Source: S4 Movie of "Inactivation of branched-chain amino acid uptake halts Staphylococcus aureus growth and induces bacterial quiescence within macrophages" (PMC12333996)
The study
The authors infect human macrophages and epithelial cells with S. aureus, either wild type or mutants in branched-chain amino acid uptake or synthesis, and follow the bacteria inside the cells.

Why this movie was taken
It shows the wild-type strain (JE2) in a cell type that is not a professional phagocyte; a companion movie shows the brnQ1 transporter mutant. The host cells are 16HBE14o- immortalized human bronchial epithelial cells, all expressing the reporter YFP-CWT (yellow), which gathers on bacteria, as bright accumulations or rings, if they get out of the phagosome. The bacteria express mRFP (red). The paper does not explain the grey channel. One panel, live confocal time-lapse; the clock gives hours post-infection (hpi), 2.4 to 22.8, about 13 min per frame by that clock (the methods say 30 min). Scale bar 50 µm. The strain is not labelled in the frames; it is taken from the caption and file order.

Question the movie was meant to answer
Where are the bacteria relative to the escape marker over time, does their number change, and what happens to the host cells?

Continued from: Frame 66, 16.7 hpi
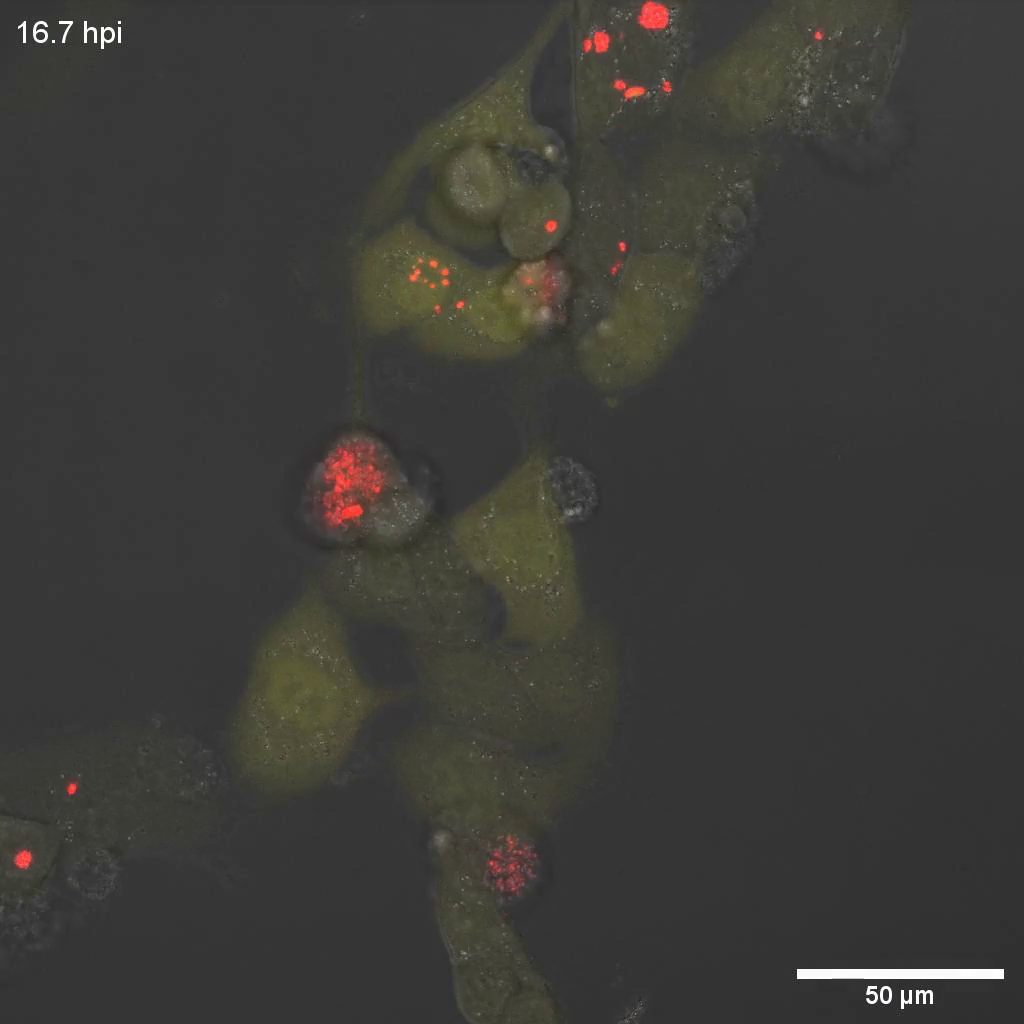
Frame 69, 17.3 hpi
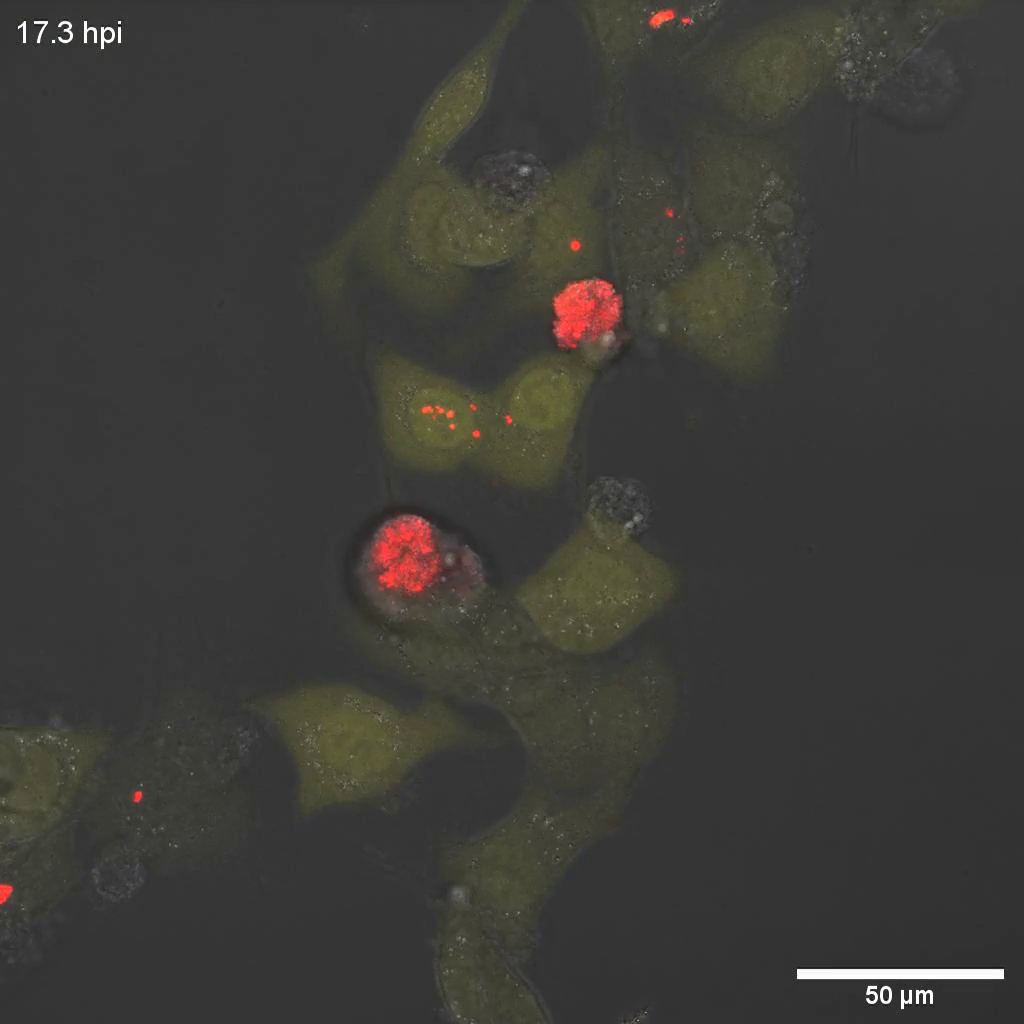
The larger of the two recent corpses and its smaller companion both hold dense *S. aureus*, so each dead epithelial cell probably remains a growth site. In the smaller one, mRFP goes from faint and patchy to a packed mass about 16 µm wide by 16.9 hpi, then fills in further without widening. Replication cannot do this in 13 minutes, so bacteria must have come into focus, and the looser look at 15.1 hpi need not have meant dispersal. In the larger corpse the mass becomes rounder and more compact, fitting packing within a residual envelope. Neither shows clear YFP-CWT.

The burst corpse's remnant falls to a few cocci by 16.9 hpi and is gone by 17.3 hpi, through further shedding, lysis or defocus.

The ring cell reaches the upper edge of the field still spread, and its lower group keeps faint partial YFP-CWT, so the breach suspected at 16.4–16.7 hpi probably persists. The bright cell and its sister move away from the cells above, opening a gap, and their bacteria stay small and uncoated. The recently divided daughters flatten and respread, one still carrying a single uncoated group, so apparently enclosed bacteria remain compatible with motility and division.

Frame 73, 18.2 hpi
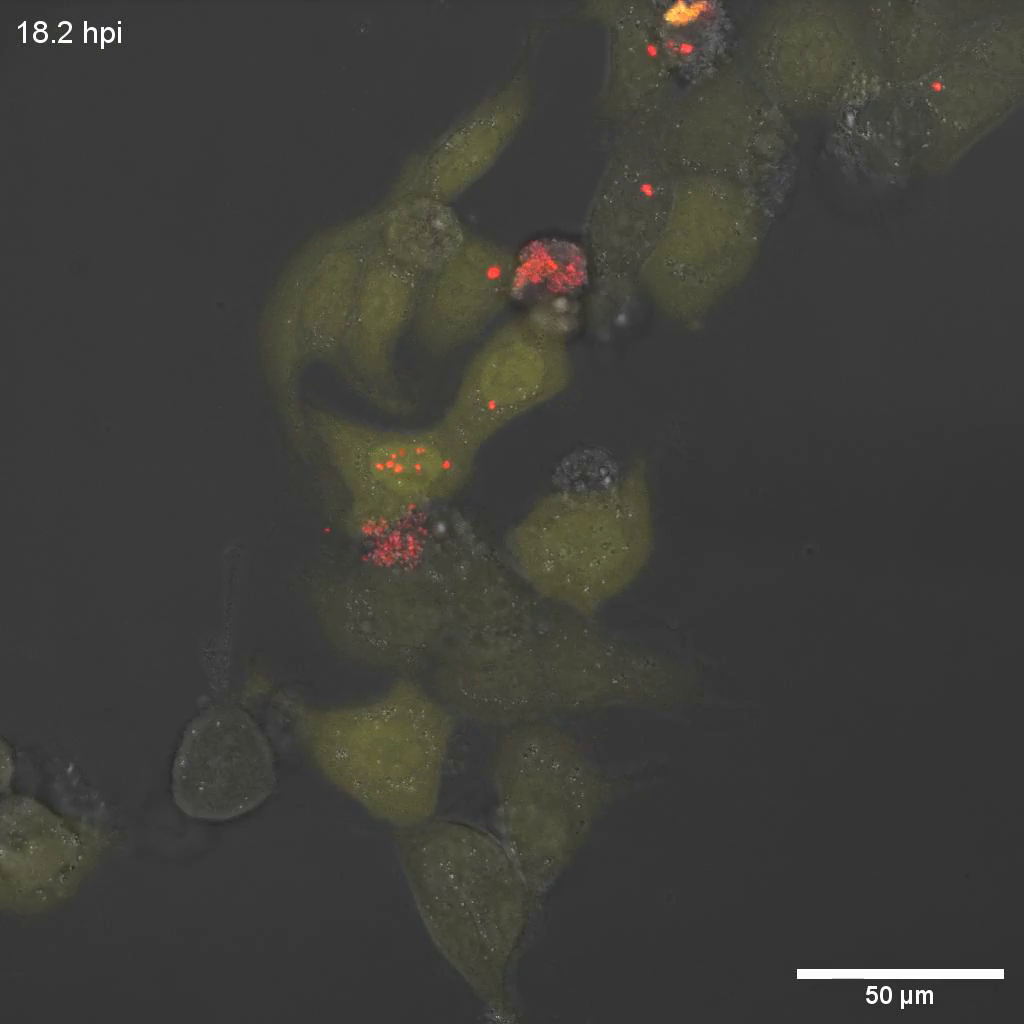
The larger recent corpse now ruptures, releasing *S. aureus* as the lower corpse did. Its mRFP mass widens to nearly 20 µm by 17.5 hpi, with the first cocci spilling from one side, and by 17.8 hpi single cocci and small clumps scatter over the bright cell and beyond. Growth probably strained a failing envelope until it gave way. Most released cocci leave view by 18.0 hpi, and the remnant loosens and thins, through dispersal, bacterial lysis or both.

The bright cell's own bacteria stay small, uncoated and similar in number, so contact with spilled cocci has not yet produced visible uptake. The smaller corpse's mRFP becomes patchy and partly recovers, so focus is the likelier cause.

At the upper edge, a granular, collapsed host carries a strongly YFP-CWT-coated cluster beside uncoated bacteria. It is probably the ring cell, because it lies where that cell left view at 17.3 hpi and above the same infected neighbour. If so, a host that had kept mostly uncoated groups for hours collapsed less than two hours after partial coating returned.

A YFP-poor lower-left cell retracts smoothly, leaving a thin tail, either for mitosis or through detachment.

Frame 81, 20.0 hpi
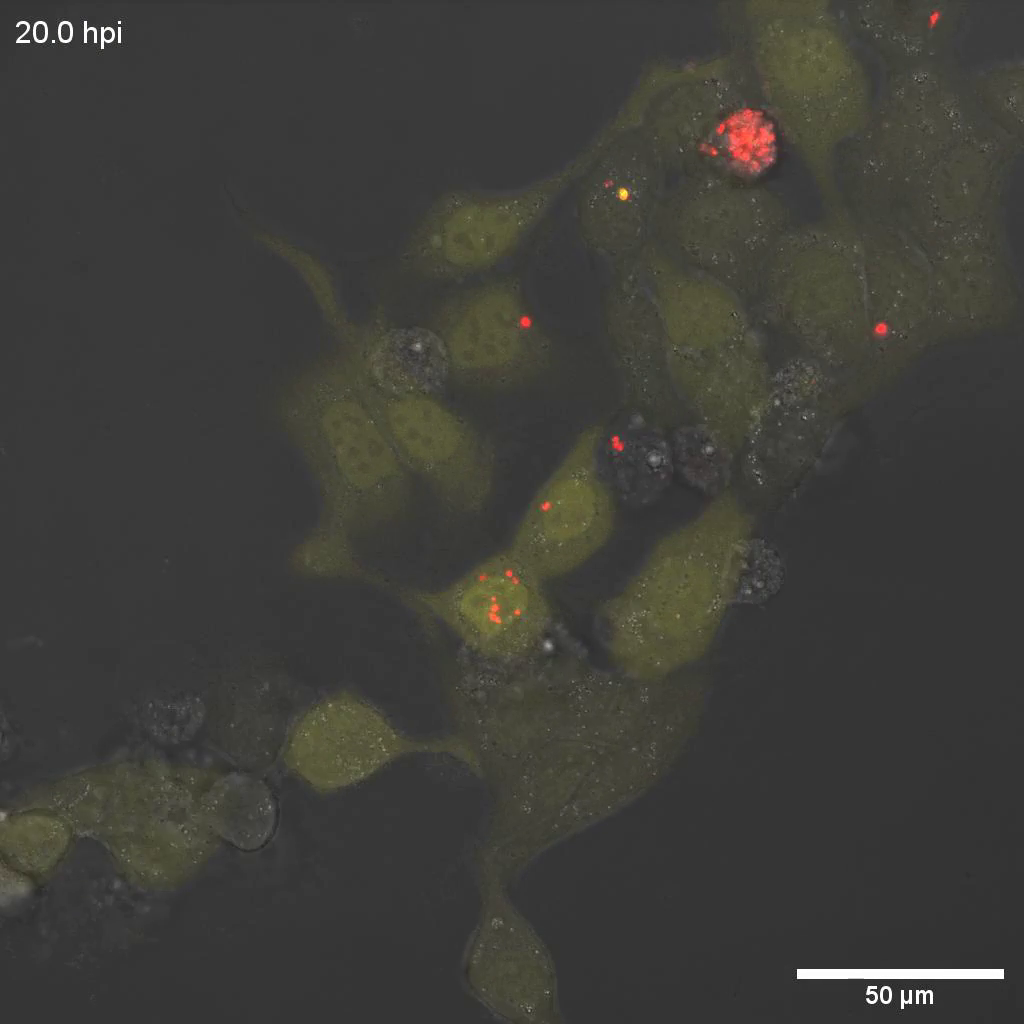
The smaller recent corpse now gives up its *S. aureus* too. It swells from about 18 to 22 µm by 19.1 hpi, its cocci loosening and a few lying outside; by 19.3 hpi nearly all its mRFP is gone, leaving a granular husk. Bacterial growth probably strained a weakened envelope. Few cocci are seen outside, so lysis within the opened corpse is at least as likely as dispersal, and none of the cocci released so far has founded visible growth outside cells.

Escape can also follow cell division. A YFP-poor cell with an uncoated bacterial group rounds at 18.4 hpi, shows a probable metaphase plate at 18.9 hpi and divides by 19.1 hpi. By 19.5 hpi a bacterial group in what is probably its upper daughter carries YFP-CWT, while that host respreads. Mitosis does not prevent a later breach; whether it promotes one is unknown.

In the upper-edge corpse, probably the former ring cell, YFP-CWT fades by 18.9 hpi and mRFP later expands to about 14 µm, fitting reporter loss and growth, with some focus change. The retracted lower-left cell divides by 19.3 hpi, resolving that doubt. The bright cell's bacteria remain uncoated.

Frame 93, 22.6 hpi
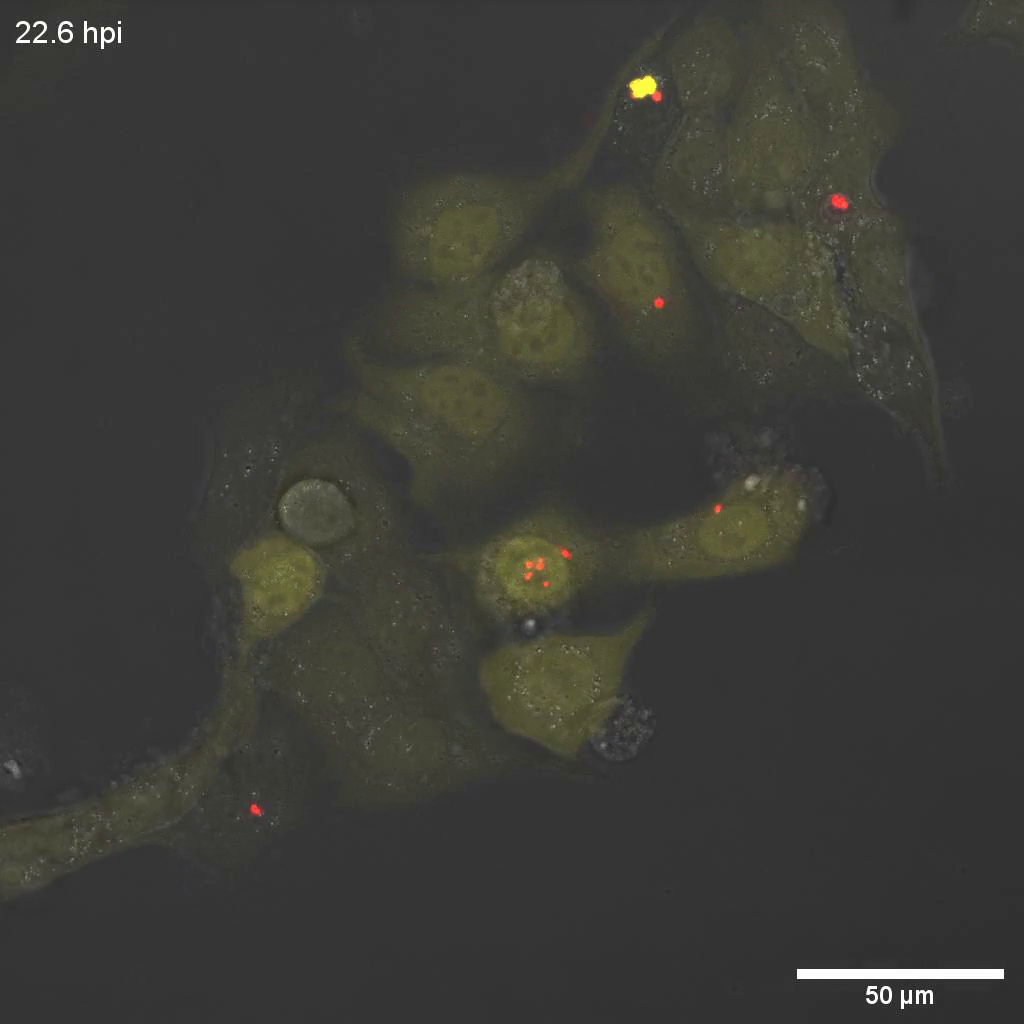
The respread daughter now hosts the interval's main escape, so bacteria carried through mitosis can later breach and thrive. Its YFP-CWT-coated cluster brightens from about 20.2 hpi and widens from about 3 to 7 µm by 22.6 hpi, becoming lobed. This fits cytosolic replication, although accumulating reporter adds apparent size. A second group gains coating at 20.2–20.8 hpi but then looks mostly mRFP, so coating can be brief; competition for reporter or focus may explain this. The host has not clearly collapsed about three hours after breach.

The upper-edge corpse, packed with bacteria, looks looser by 21.1–21.3 hpi as it drifts out of the field. At 21.9 hpi loose cocci scatter over about 30 µm near where it left, and they are gone by 22.2 hpi. That corpse, or one just outside the field, has probably ruptured.

In the bright cell and its sister, bacteria remain small, uncoated and no more numerous, suggesting long-lasting confinement.

The host's neighbour divides by 21.5 hpi and respreads. A lower-left cell divides by 20.8 hpi, but one daughter stays round, perhaps failing to reattach, despite no visible bacteria.

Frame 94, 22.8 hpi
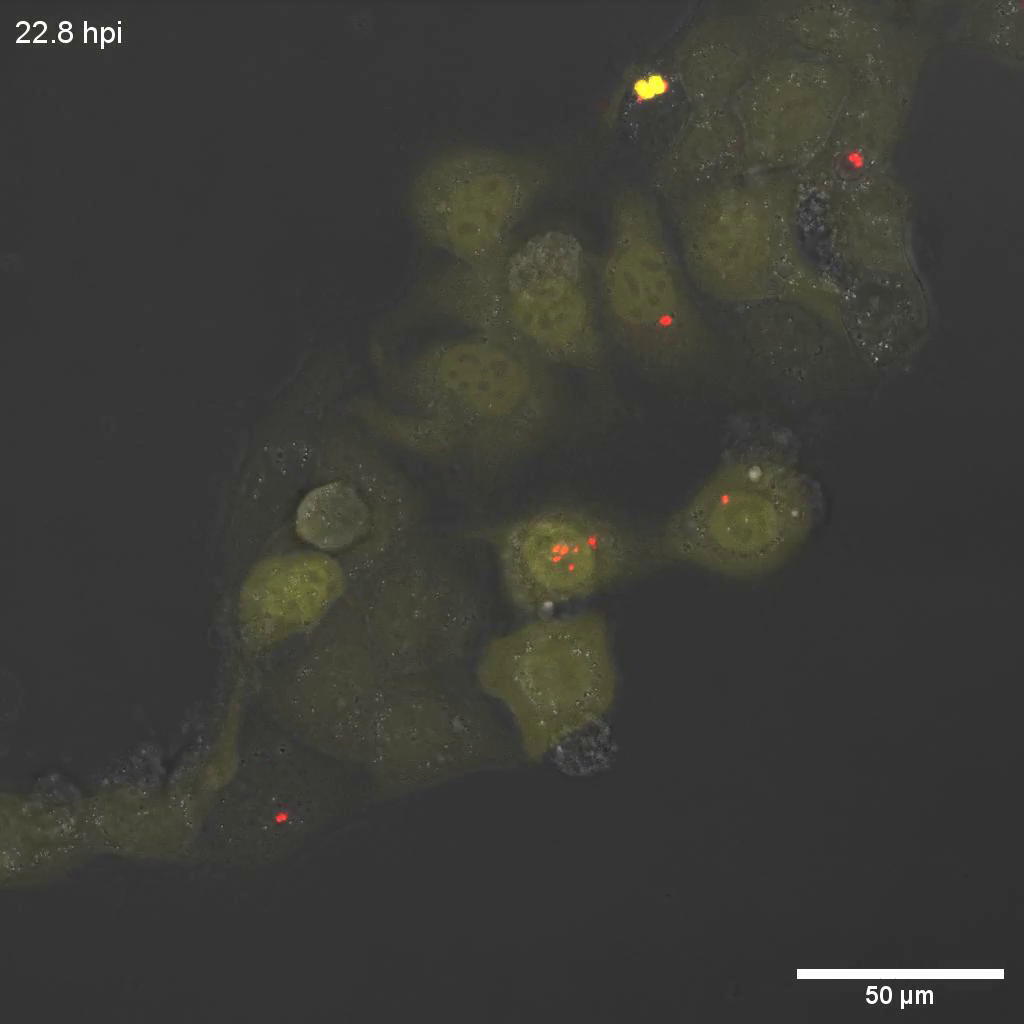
Over this last step the infection holds steady, with escaped and apparently enclosed *S. aureus* persisting in different epithelial cells. In the daughter cell with the late breach, the cluster stays strongly coated with YFP-CWT, about 7–8 µm wide with a thin mRFP fringe. Its host looks dark and granular, but no clear collapse is visible, so its fate stays open.

The bacteria in the bright cell and its right-hand neighbour remain small and uncoated despite ample reporter. These are the two daughters of the infected cell that divided at 8.3 hpi, so their bacteria have stayed unexpanded through one host division. The neighbour draws in and the bridge between them thins, without blebbing, so this is probably motility. At the upper right, an uncoated group lies against a round outline about 6–7 µm across, possibly a spacious vacuole. The unattached daughter stays round, its edge less even, which may mean it is failing.

Across the movie, breach usually preceded strong growth, collapse and loss or release of bacteria, though a few uncoated groups also enlarged. Hosts without visible breach often survived and divided. Whether BrnQ1 matters needs the mutant movie.

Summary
Wild-type *S. aureus* enters bronchial epithelial cells into phagosomes, where it appears to stay confined unless the membrane fails. YFP-CWT from the host cytosol then binds the exposed bacterial walls. At 2.4 hpi, cells held few, mostly uncoated bacteria. Coating appeared from about 2.6 hpi, often on one group while others in the same cell stayed uncoated, so phagosomes seem to fail separately. Coated clusters usually enlarged, and hosts shrank into granular, blebbed corpses, the first by 5.7 hpi and others through 14.2 hpi, typically 1.5 to 3 hours after breach; another was dead by 18.2 hpi. In corpses YFP-CWT faded while mRFP masses expanded, probably through reporter leakage, dilution by new walls and continued growth. Corpses then lost their bacteria: the first three emptied by about 9.4 hpi, some through a diffuse mRFP haze; another opened at 11.4–12.2 hpi; and cocci scattered at 16.0 and 17.8 hpi, with a smaller spill at 19.1 hpi. No visible growth outside cells followed. Meanwhile, cells without visible escape moved and divided, some carrying bacteria. At 22.8 hpi, one coated cluster persisted beside cells with small, uncoated groups.

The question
The movie answers this partly.

- Location: it is clearest here. Bacteria start mostly uncoated (2.4 hpi), and coated and uncoated groups coexist at 8.7, 14.2 and 22.8 hpi. An uncoated bacterium is not always enclosed, because coating fades.
- Number: growth is supported by enlarging coated clusters (about fourfold in area from 5.0 to 6.8 hpi) and dense corpse masses (14.2 and 16.7 hpi), but loss from corpses, focus and drift prevent counting.
- Host fate: collapse repeatedly follows breach (8.7 and 14.2 hpi), while many hosts without visible escape survive. The link is correlative, and death is inferred from shape.

In the companion mutant field, strong coating spreads later, after about 9 hpi rather than from 3–4 hpi, but one field each cannot show what BrnQ1 contributes.

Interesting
1. Long confinement. About ten bacterial spots in one lineage stayed small and uncoated from 2.4 to 22.8 hpi, through the host's division at 8.3 hpi, and ended up in both daughters. They may be starved, dormant or dead inside phagosomes. I am fairly confident of the lack of expansion, less of the cause. LAMP1 and pH markers, a fluorescence-dilution growth reporter and regrowth after sorting would separate these.

2. Growth without coating. A 9 µm uncoated mass lay beside a coated cluster in a living, YFP-expressing cell (10.1–10.7 hpi), and the ring cell's largest uncoated group grew from about 5 to 7.5 µm (14.2–16.7 hpi). Replication in vacuoles is plausible and known elsewhere (PMC8013776); the ring cell's reporter is dim, and that cell probably collapsed by 18.2 hpi. Confidence is moderate. Z-stacks with a vacuole-membrane marker would test it.

3. Corpses as protected growth chambers. Bacteria packed into smooth envelopes, then scattered or faded within minutes to an hour. A residual membrane may shield them until it opens. What removes them afterwards is unclear: similar assays keep lysostaphin in the medium (PMC7773986), which would lyse exposed cocci, whereas shedding would disperse them. Confidence is moderate, since focus shifted. A membrane dye, an impermeant DNA dye and faster volume imaging, with and without lysostaphin, would separate these.

